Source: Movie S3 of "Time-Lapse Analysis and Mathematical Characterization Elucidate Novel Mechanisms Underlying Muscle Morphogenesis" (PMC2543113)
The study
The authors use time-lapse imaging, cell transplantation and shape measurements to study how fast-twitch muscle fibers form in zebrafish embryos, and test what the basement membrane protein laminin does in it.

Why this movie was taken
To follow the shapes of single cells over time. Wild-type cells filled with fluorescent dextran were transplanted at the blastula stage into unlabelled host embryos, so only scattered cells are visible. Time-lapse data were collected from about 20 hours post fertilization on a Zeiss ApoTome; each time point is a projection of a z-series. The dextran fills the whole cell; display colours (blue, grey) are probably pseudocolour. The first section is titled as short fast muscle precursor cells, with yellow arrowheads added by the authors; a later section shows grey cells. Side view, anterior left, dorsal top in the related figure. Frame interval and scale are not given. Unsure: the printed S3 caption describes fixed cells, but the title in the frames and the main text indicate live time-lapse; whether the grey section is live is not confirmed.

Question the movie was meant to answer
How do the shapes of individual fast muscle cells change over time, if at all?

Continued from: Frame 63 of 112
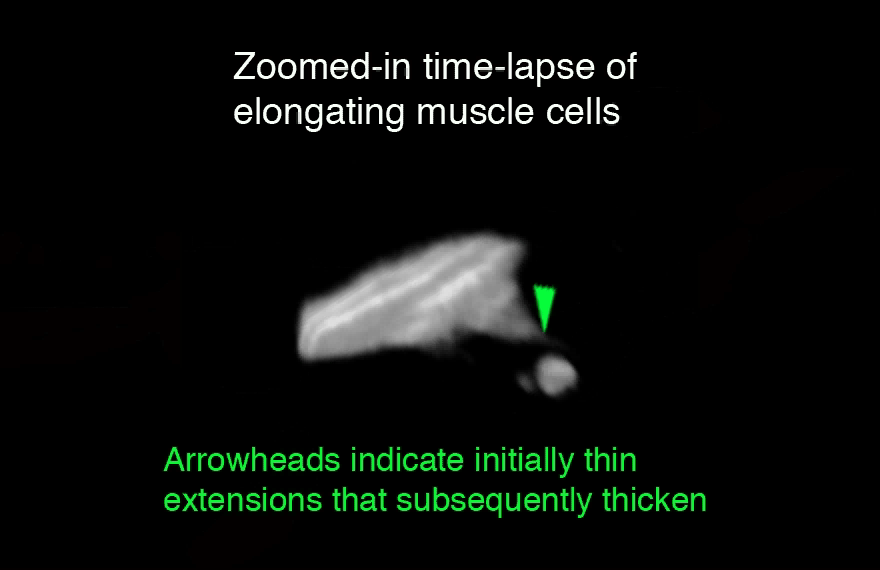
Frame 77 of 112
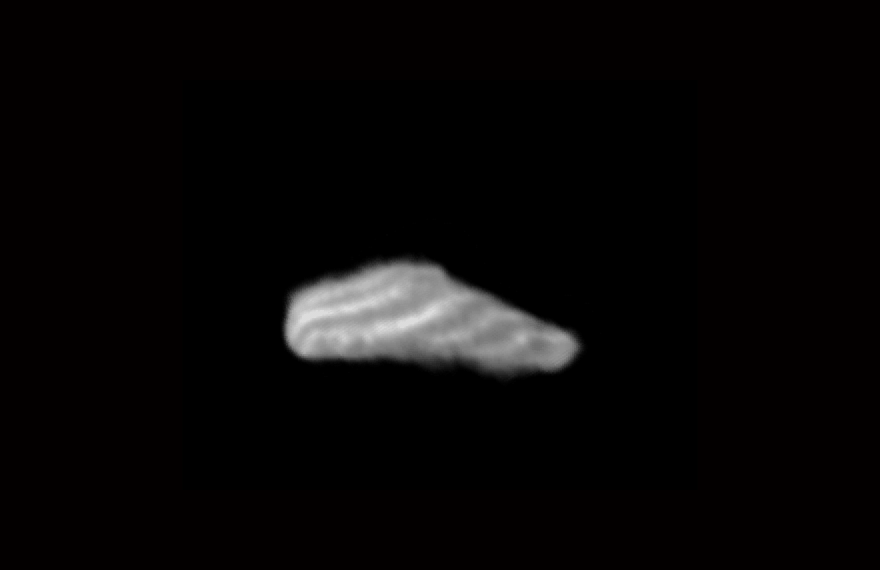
The thin posterior extension thickens into a broad arm of the group, repeating the extend-then-thicken sequence at higher magnification. The shape first holds still, probably a paused title image. At the first new time point the extension is still a thin wisp, slightly clearer, and at the next it has become a wide, blunt lobe, which then merges into a continuous taper. The posterior end finishes only slightly beyond the wisp's tip while the width behind it grows greatly, as expected if cytoplasm fills a process whose tip is held, though other cells sliding along it would look similar.

The round body disappears while the extension is still thin, so the lobe did not cover or absorb it. It was probably a separate cell or fragment that moved away or left the imaged depth. The rounded bulge that then caps the lobe lies farther dorsally and may be the swollen end of the process.

The dorsal cells' blunt posterior end bulges into a hump, then flattens. The streaks steepen with the hump and then come to lie closer to the head-to-tail axis than at the start, but the whole bundle tilts posterior-ventrally in the same sense, so this is weak evidence that the cells are aligning. The anterior edge reshapes but stays nearly in place, consistent with anchorage.

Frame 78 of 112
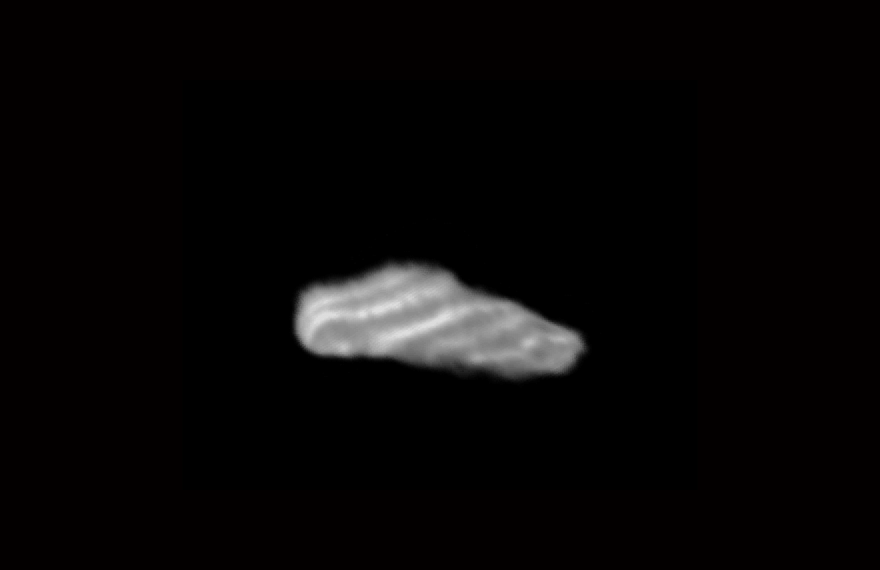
The cells stay packed as an elongated bundle and reshape only slightly over this time point, so the thickened posterior arm is holding rather than withdrawing. It fills a little more behind its tip: the dorsal margin goes from nearly straight to gently convex, while the blunt tip advances no further than the shared posterior shift. Continued cytoplasmic filling or cell packing would both fit. The anterior edge shifts slightly more than the tip, so the bundle gains no length; small movements of the attachment site or a tilt of the tissue could explain this.

Inside, the cells' boundaries become easier to follow. A smooth, rounded anterior end emerges ventrally beneath a curved bright band, and neighbouring bands run side by side, probably marking overlapping cell edges. The bands slope gently from anterior-ventral to posterior-dorsal and cross the bundle's own long axis at an angle. Persistent bands hint that these cells remain separate, but dextran cannot rule out fusion.

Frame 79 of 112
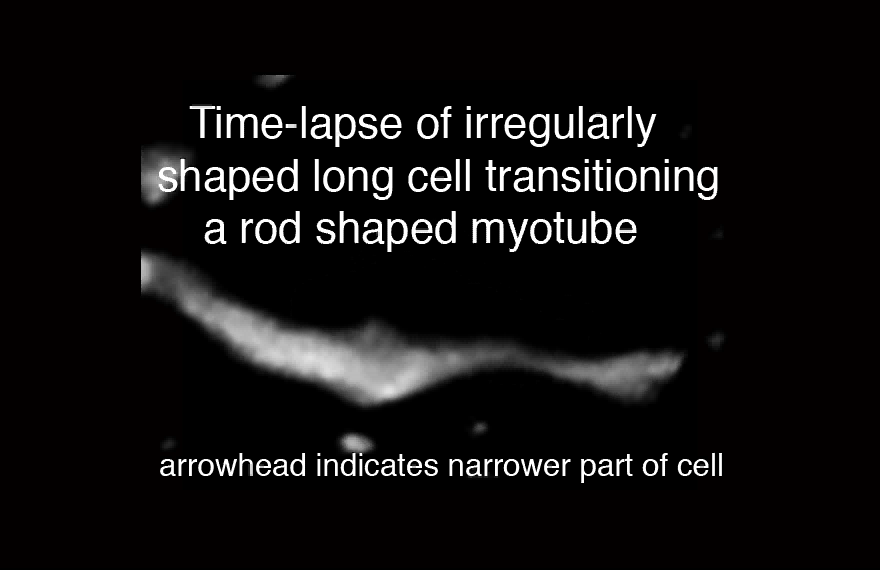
The movie cuts to a later stage, in which a cell has already become long but is not yet uniform in width, so the new shape is not something the previous bundle did between frames. The title says this irregular long cell will become a rod-shaped myotube; this frame shows only the starting shape.

Dextran-filled cytoplasm is unevenly distributed: a thick body lies anteriorly, then a slender neck, probably the narrow part the authors mean, leads to a flared posterior end. A broad end beyond a thin neck suggests that the tip has spread on a matrix, perhaps at the unlabelled somite boundary, before the middle filled. If so, the remaining step is evening out girth by moving cytoplasm, adding volume through growth or fusion, or actomyosin reshaping.

The ventral bend with its faint dorsal bump may instead be where two labelled cells meet, so the single-cell outline is uncertain, and the anterior end is cropped. Dextran does not reveal nuclei, so fusion cannot be judged.

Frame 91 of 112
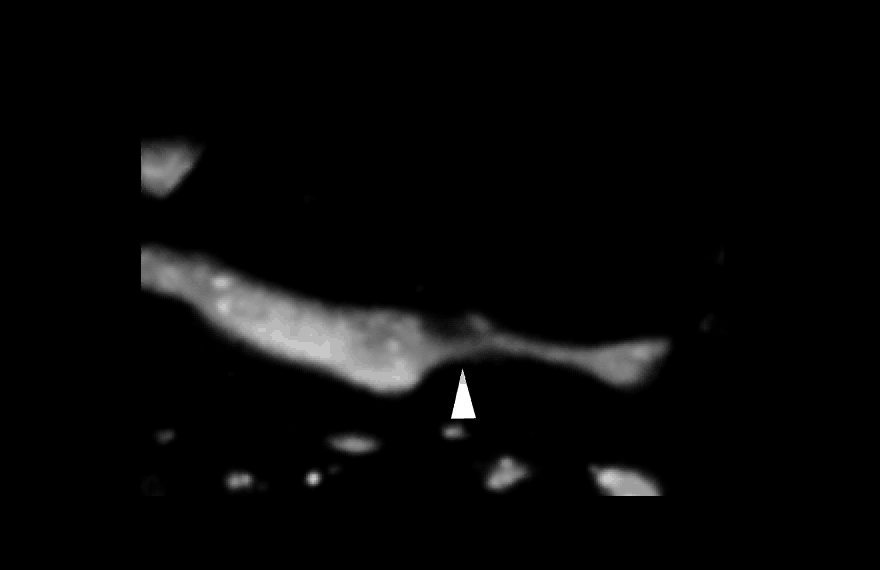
The long cell has not yet moved toward a rod. It first becomes more uneven, with cytoplasm gathering in the anterior body while the posterior neck stays thin. The body thickens and its angular ventral bend rounds into a blunt bulge, moving slightly closer to the posterior tip. The gradual taper behind it becomes a steep shoulder at the arrowhead, so the thin stretch now begins nearer the body. Cytoplasm drawn forward out of the neck by actomyosin contraction would explain this, as would bulk advancing toward a held end before it enters the neck; rotation could also change the apparent widths.

The flared posterior end becomes more compact but persists with little displacement, consistent with anchorage, though no boundary is labelled. The dorsal bump broadens, then blends into the body, leaving a small faint nub over the neck. One cell reshaping or two overlapping cells could produce this, and fusion cannot be judged from dextran.

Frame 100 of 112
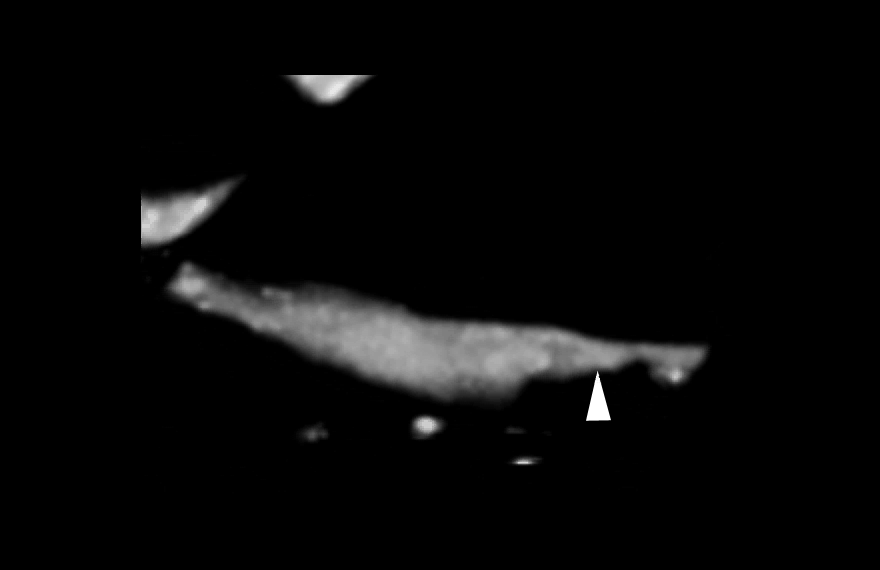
The long cell now evens out its girth, as its bulk advances posteriorly into the thin neck and leaves only a short narrow stretch before the posterior end. A dim hump first arches over the neck while the body's steep ventral shoulder remains. The dorsal side then fills into a continuous contour, and the shoulder lowers last, with much of the filling late in the interval.

The anterior end has come into view, and from then on tip-to-tip length barely changes, while the anterior part narrows as the posterior fills. Cytoplasm redistributing between held ends therefore fits better than elongation, and of the options in my last note, bulk advancing into the neck now looks likelier than contraction emptying it. The dim hump may be a thin sheet of the cell that later fills, or an overlapping, weakly labelled cell. Fusion with it is possible but untested here. The cell is still tapered and stepped, not yet a rod.

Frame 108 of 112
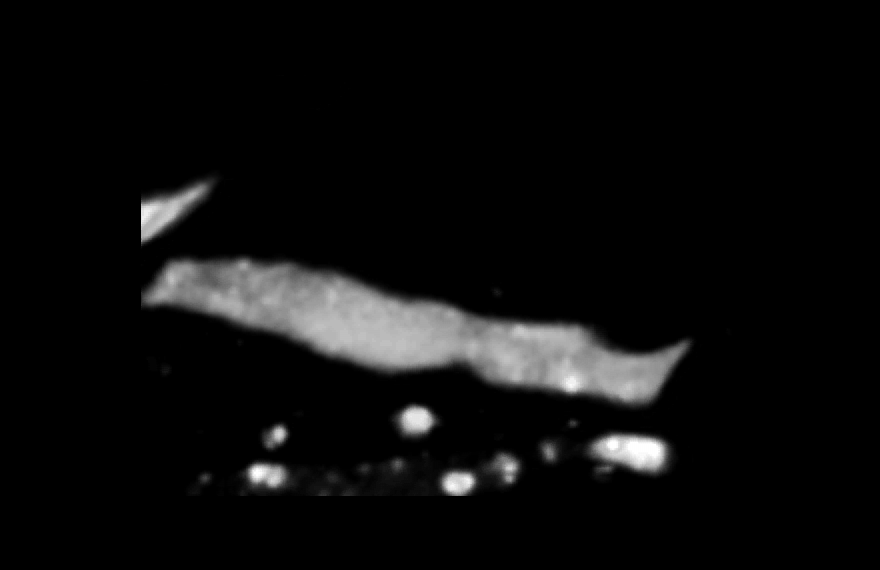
The long cell loses its thin posterior neck and becomes close to a rod, the change the title promised. The neck is still present one time point in, then fills quickly, giving a continuous body of fairly even width. The posterior end next broadens into a wide, oblique face, and the anterior end widens later while the middle slims. Length changes little, so the cell is not elongating, and cytoplasm redistributing between held ends still explains part of the change. But projected area grows by roughly 10 to 20 per cent, so the cell may also be flattening, turning, growing or fusing, or another labelled cell may overlap it.

The two end faces finally slant the same way, as would be expected if both have spread along oblique somite boundaries, which are unlabelled.

The rod is not perfectly uniform. A shallow waist appears midway, and the posterior part looks more mottled. This could be a leftover constriction or the overlap of two labelled cells, so my single-cell reading remains uncertain. The bright bodies that appear ventrally were cut off by the edge of the displayed field before, so they say nothing about the waist. The closing image repeats frame 105 with a brighter display, so it adds no new shape. Dextran cannot show whether the cell is multinucleate.

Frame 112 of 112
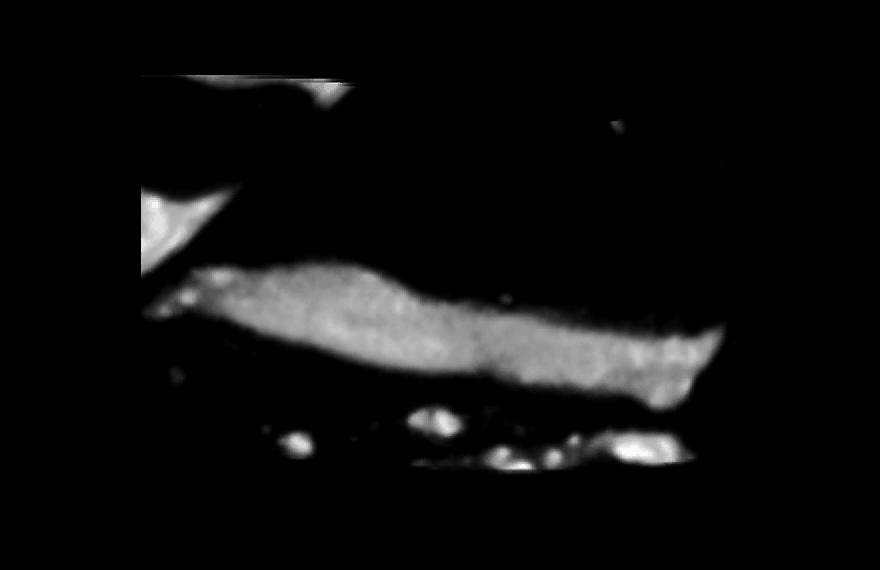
The long cell keeps its rod shape and smooths it further, so the rod holds to the end of the movie. Frames 108–110 replay 105–107 with a brighter display, so only the last two frames show new shapes. In those, the ventral notch at the waist flattens, the dorsal hollow ahead of the posterior face fills, and the posterior half becomes an even band.

Tip-to-tip length changes little, yet projected area grows by about a fifth over these two new time points. Cytoplasmic redistribution alone would not widen the whole cell unless it also flattens or turns in the projection, so added volume from growth or fusion is a real alternative, as is an overlapping second cell. Dextran cannot decide between them, and whether one cell or two met at the waist remains open.

The anterior end narrows into a dim, spotted taper, while a dorsal hump behind it flattens and then stands out again, so girth still fluctuates. The neighbouring anterior cell's slanted edge faces this end across a dark gap, fitting an unlabelled somite boundary.

Overall, the movie shows shape change throughout: reversible protrusion, extension with later thickening, and finally evening into a rod. It does not test laminin or fusion.

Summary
Fast muscle precursors start short and must lengthen until, as other work shows, their ends attach at junctions derived from somite boundaries [PMC4852425]. The frame interval is unknown, so frame numbers stand in for times. Cuts separate different stages, titles are held images, and frames 58–60 and 108–110 replay 55–57 and 105–107.

In frames 1–24, short precursors extend and withdraw small protrusions, rounding and spreading out of step with neighbours, with no lasting head-to-tail axis. In frames 25–62, many cells are spindle-shaped. Several send out thin processes, mostly posterior-dorsal, which then fill from the base: the ventral cell in frames 38–43, the far-ventral cell in 52–62 and the posterior pair by 62. In the ventral cell, the tip advances first, lengthening the cell by about a tenth between 38 and 39; filling then adds little length, so cytoplasm probably moves behind a held tip. The polygonal cell merely fluctuates. In frames 63–78, a bundle's thin extension becomes a broad arm. In frames 79–112, an irregular long cell first becomes more uneven, then fills its neck, forming a near-rod by 105 that persists. Its length stays nearly constant while its projected area grows, so redistribution may not be the whole story. Adhesion, actin and fusion are not labelled.

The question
The movie clearly shows that individual fast muscle cells change shape, but only partly shows how one cell becomes a fiber. Frames 1–24 show reversible protrusion in short cells. Frames 38–43 best show a process extending and then thickening in one cell, repeated in 52–62 and consistent with the bundle in 63–78. Frames 91–112 show an uneven long cell becoming nearly rod-shaped. No cell is followed from short precursor to rod, so the order of stages relies on the authors' titles. Unknown timing and scale prevent rates, and overlap, depth or brightness changes blur some outlines, including the anterior body in frames 12–24, which becomes two cells. The movie tests neither laminin's role nor fusion.

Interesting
1. Lengthening and thickening appear separable, and thickening may reverse: the bipolar cell's posterior neck looks filled at 48, narrow at 55 and wider again at 61. Cytoplasm may shuttle behind a stable tip. I have low to moderate confidence, since both filling steps coincide with brightening of the whole field, and overlap or rotation could mimic them. Three-dimensional volume measurements with membrane and actin reporters, plus myosin inhibition, would test this.

2. The bipolar cell's posterior tip stays beside the next spindle cell's anterior tip while both reshape (frames 38–62). Cells of adjacent somites may hold matching positions through shared boundary matrix. The persistence is fairly clear; the boundary and adhesion are guesses. Labelling laminin and integrin or dystroglycan complexes live, then cutting one cell with a laser, would show whether its partner recoils.

3. New processes mostly point posterior-dorsally (frames 38–62), suggesting a directional cue or simply boundary geometry. In the study's companion movies with outlined cell borders, several tracked ventral cells tilt the same way between chevron-shaped boundaries, while a dorsal one tilts the opposite way, so geometry may suffice. I have low to moderate confidence, because few cells are labelled and depth changes reveal some threads. Scoring process direction in many cells against labelled boundaries, including in embryos with disrupted boundaries, would test it.

4. The long cell becomes a rod with little change in length, yet its projected area rises by about a third between frames 100 and 112. Flattening, rotation, growth, fusion with a neighbour or an overlapping cell could each do this. The increase is fairly clear, although display brightness varies; its cause is unknown. Measuring volume and counting nuclei live in such a cell would separate these.

